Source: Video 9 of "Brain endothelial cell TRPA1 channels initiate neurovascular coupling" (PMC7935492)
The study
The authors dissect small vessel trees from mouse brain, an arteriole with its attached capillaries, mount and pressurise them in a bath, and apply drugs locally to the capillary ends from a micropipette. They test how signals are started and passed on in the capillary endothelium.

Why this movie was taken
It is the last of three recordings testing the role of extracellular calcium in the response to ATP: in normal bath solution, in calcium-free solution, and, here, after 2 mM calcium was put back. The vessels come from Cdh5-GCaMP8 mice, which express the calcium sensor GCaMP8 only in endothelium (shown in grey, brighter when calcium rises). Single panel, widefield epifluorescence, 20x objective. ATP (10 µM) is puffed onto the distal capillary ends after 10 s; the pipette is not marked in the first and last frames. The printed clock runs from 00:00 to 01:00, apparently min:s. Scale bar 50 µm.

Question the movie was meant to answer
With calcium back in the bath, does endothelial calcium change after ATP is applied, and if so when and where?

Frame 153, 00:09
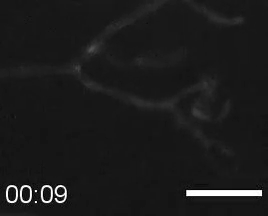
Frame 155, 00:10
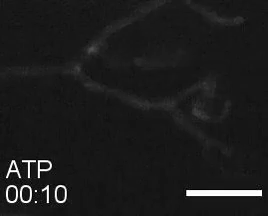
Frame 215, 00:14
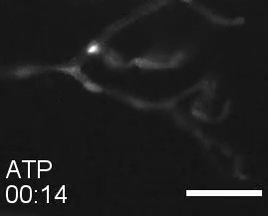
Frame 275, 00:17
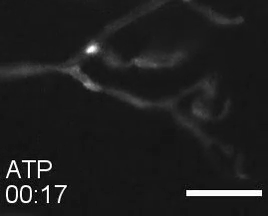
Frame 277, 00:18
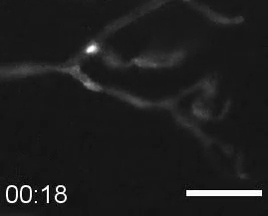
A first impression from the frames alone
Calcium rise in the lower branch runs toward the distal ends, not away from them. Seen in the frames and earlier notes: the start of the lower branch lights at about 12.5 s, its middle fills until about 17.8 s, and the stretch near the second division peaks only at about 20 s, after the ATP label has gone. The curled ends rise late and weakly. If ATP reached these distal ends first and the signal travelled back to the stem, the order should be reversed. The middle capillary (about 11 s) and the patch (about 11.5 s) respond before the lower branch starts. Inference: calcium may have entered through the middle capillary, reached the branch point and then run down a side branch against the expected direction. Alternatives are that the ATP plume was centred nearer the middle capillary, or that distal cells have fewer receptors or are damaged. If the signal really travelled, endothelial calcium signalling here would not be restricted to the arteriole-ward direction, and one capillary could recruit its siblings.

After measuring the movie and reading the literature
Outward calcium order in one capillary branch, once
After ATP was puffed on a tiny brain vessel tree, three spots along one branch lit one after another away from the trunk, but this order appeared in one of two recordings of that vessel and the branch's far tip had lit first, so a signal running outward along the branch is not established.

No test of cause is possible here: there is no tracer with the ATP, no visible pipette, no single-cell release. What can be judged is order, in two responding recordings of one vessel tree, and the full outward order appears in one of the two.

In Video 9 three spots in the lower branch respond outward: L1 near the fork at 12.6 s, L2 at 13.5 s and L4 past the second division at 14.4 s, an order held in 88-99% of 200 ROI and threshold choices. It is not a moving front; the stretches between are dim or late. The curled end (14.2 s) is not reliably later than L2.

Several measurements weaken the idea of a signal that came through the branch point and ran outward. The far tip of what looks like the same branch brightens first in both recordings (10.4 and 10.3 s), but not in calcium-free bath. In Video 9, L1 precedes the fork in 99% of choices, and calcium then rises inward to fork and stem. Video 7 (same tree by eye) gives curl 14.8 s, L1 and L4 15.3 s, L2 15.7 s: L1 before L2 repeats, the rest does not.

Against my reading: in Video 7, L1 precedes the fork in only 76% of choices, and the two rise thresholds disagree on direction. Its timing also suffers most from compression. Ranks over 12 sites agree between recordings (0.84), and path length ranks Video 9 onsets almost as well as straight-line distance (0.92 against 0.95). No single source explains the tip with the rest. Fitted plume speeds (9-15 um/s) are below the dye's. The upper branch hardly responds. In Video 3 one side stub ends last, a weak hint of outward order.

I still favour separate triggering by spreading ATP on unequally sensitive cells, at about 55%. The dye control shows haze roughly 200 um to the arteriole side of the pipette within about 3 s, wider than this field, though in one other preparation. Plume and sensitivity are inferred; only timings are seen.

The paper reports spread to adjacent cells, drawn arteriole-ward, and does not place the ROIs of Fig. 5I. Uneven sensitivity and multi-directional waves are known in artery endothelium, and spread past a junction in culture. The residue is a caution: ROI latency alone cannot separate propagation from drug arrival in this tree.

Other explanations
(a) Signal from middle capillary/patch enters L1 and runs outward, ~22%. For: Video 9 order mid 11.20, patch 11.46, L1 12.62, L2 13.53, L4 14.43 s; path-length rho 0.92; L1 before L2 in both recordings; Video 3 stub end last. Against: L1 precedes the fork, 0.99 in Video 9 but only 0.76 in Video 7; mid before patch only 0.71 in Video 9; in Video 7 L4 and curl are not later than L2. A jump through the bath by released ATP would escape the fork objection.
(b) Signals start at both ends and meet, ~15%. For: early tip; Video 7 curl 14.82, L4 15.34, L2 15.73 s, and within L4 a rise from 15.34 s distally to 15.99 s proximally; Video 5 pattern. Against: 4-5 s between tip and L4; the chain joining them rises by only 4.5 and 0.6.
(c) Damaged or receptor-poor distal cells alone, ~5%. For: weak L3 and curl end. Against: curl and L4 rise by 13-18 in both recordings.
(d) Motion, focus or compression, ~3%. Against: stable registration, silent Video 8.

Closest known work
Nearest: PMC4836367 (opened): in intact artery endothelium, cells differ widely in acetylcholine sensitivity, waves run in several directions, and patterns approximately repeat on re-stimulation. Same: response order set partly by cell sensitivity, spread to neighbours. Differs: artery, bath agonist, store release; its pattern repeats, whereas here part of the order changes.
PMC3531288 (opened): calcium waves in cultured endothelial T structures; in the model they can enter backbone and side branch. Differs: culture, mechanical stimulus.
PMC7935492 (source, opened): same ATP response, described as travelling towards the arteriole.
PMC5215486 (opened): ATP in a daughter branch gives dilation conducted to the parent arteriole, with tracer. Differs: dilation, skeletal muscle.
PMC12243451 (abstract only): regenerative IP3 calcium spread in artery.
Left as new: one recording of outward order in a brain capillary side branch, cause unknown.

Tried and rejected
Smooth travelling front: rejected, separate spots with dim gaps. Entry through visible calcium at the fork: rejected for Video 9; undecided for Video 7, where 25% and 50% thresholds disagree. One plume source for every site: rejected because of the early tip. Path length as the better predictor: not better, though fits are unequal in parameters. Puff movement making the tip appear: unlikely, no rise in Video 8; not excluded if the pipette had moved. Clean repeat in Videos 3 and 5: none, one weak hint in the Video 3 stub.

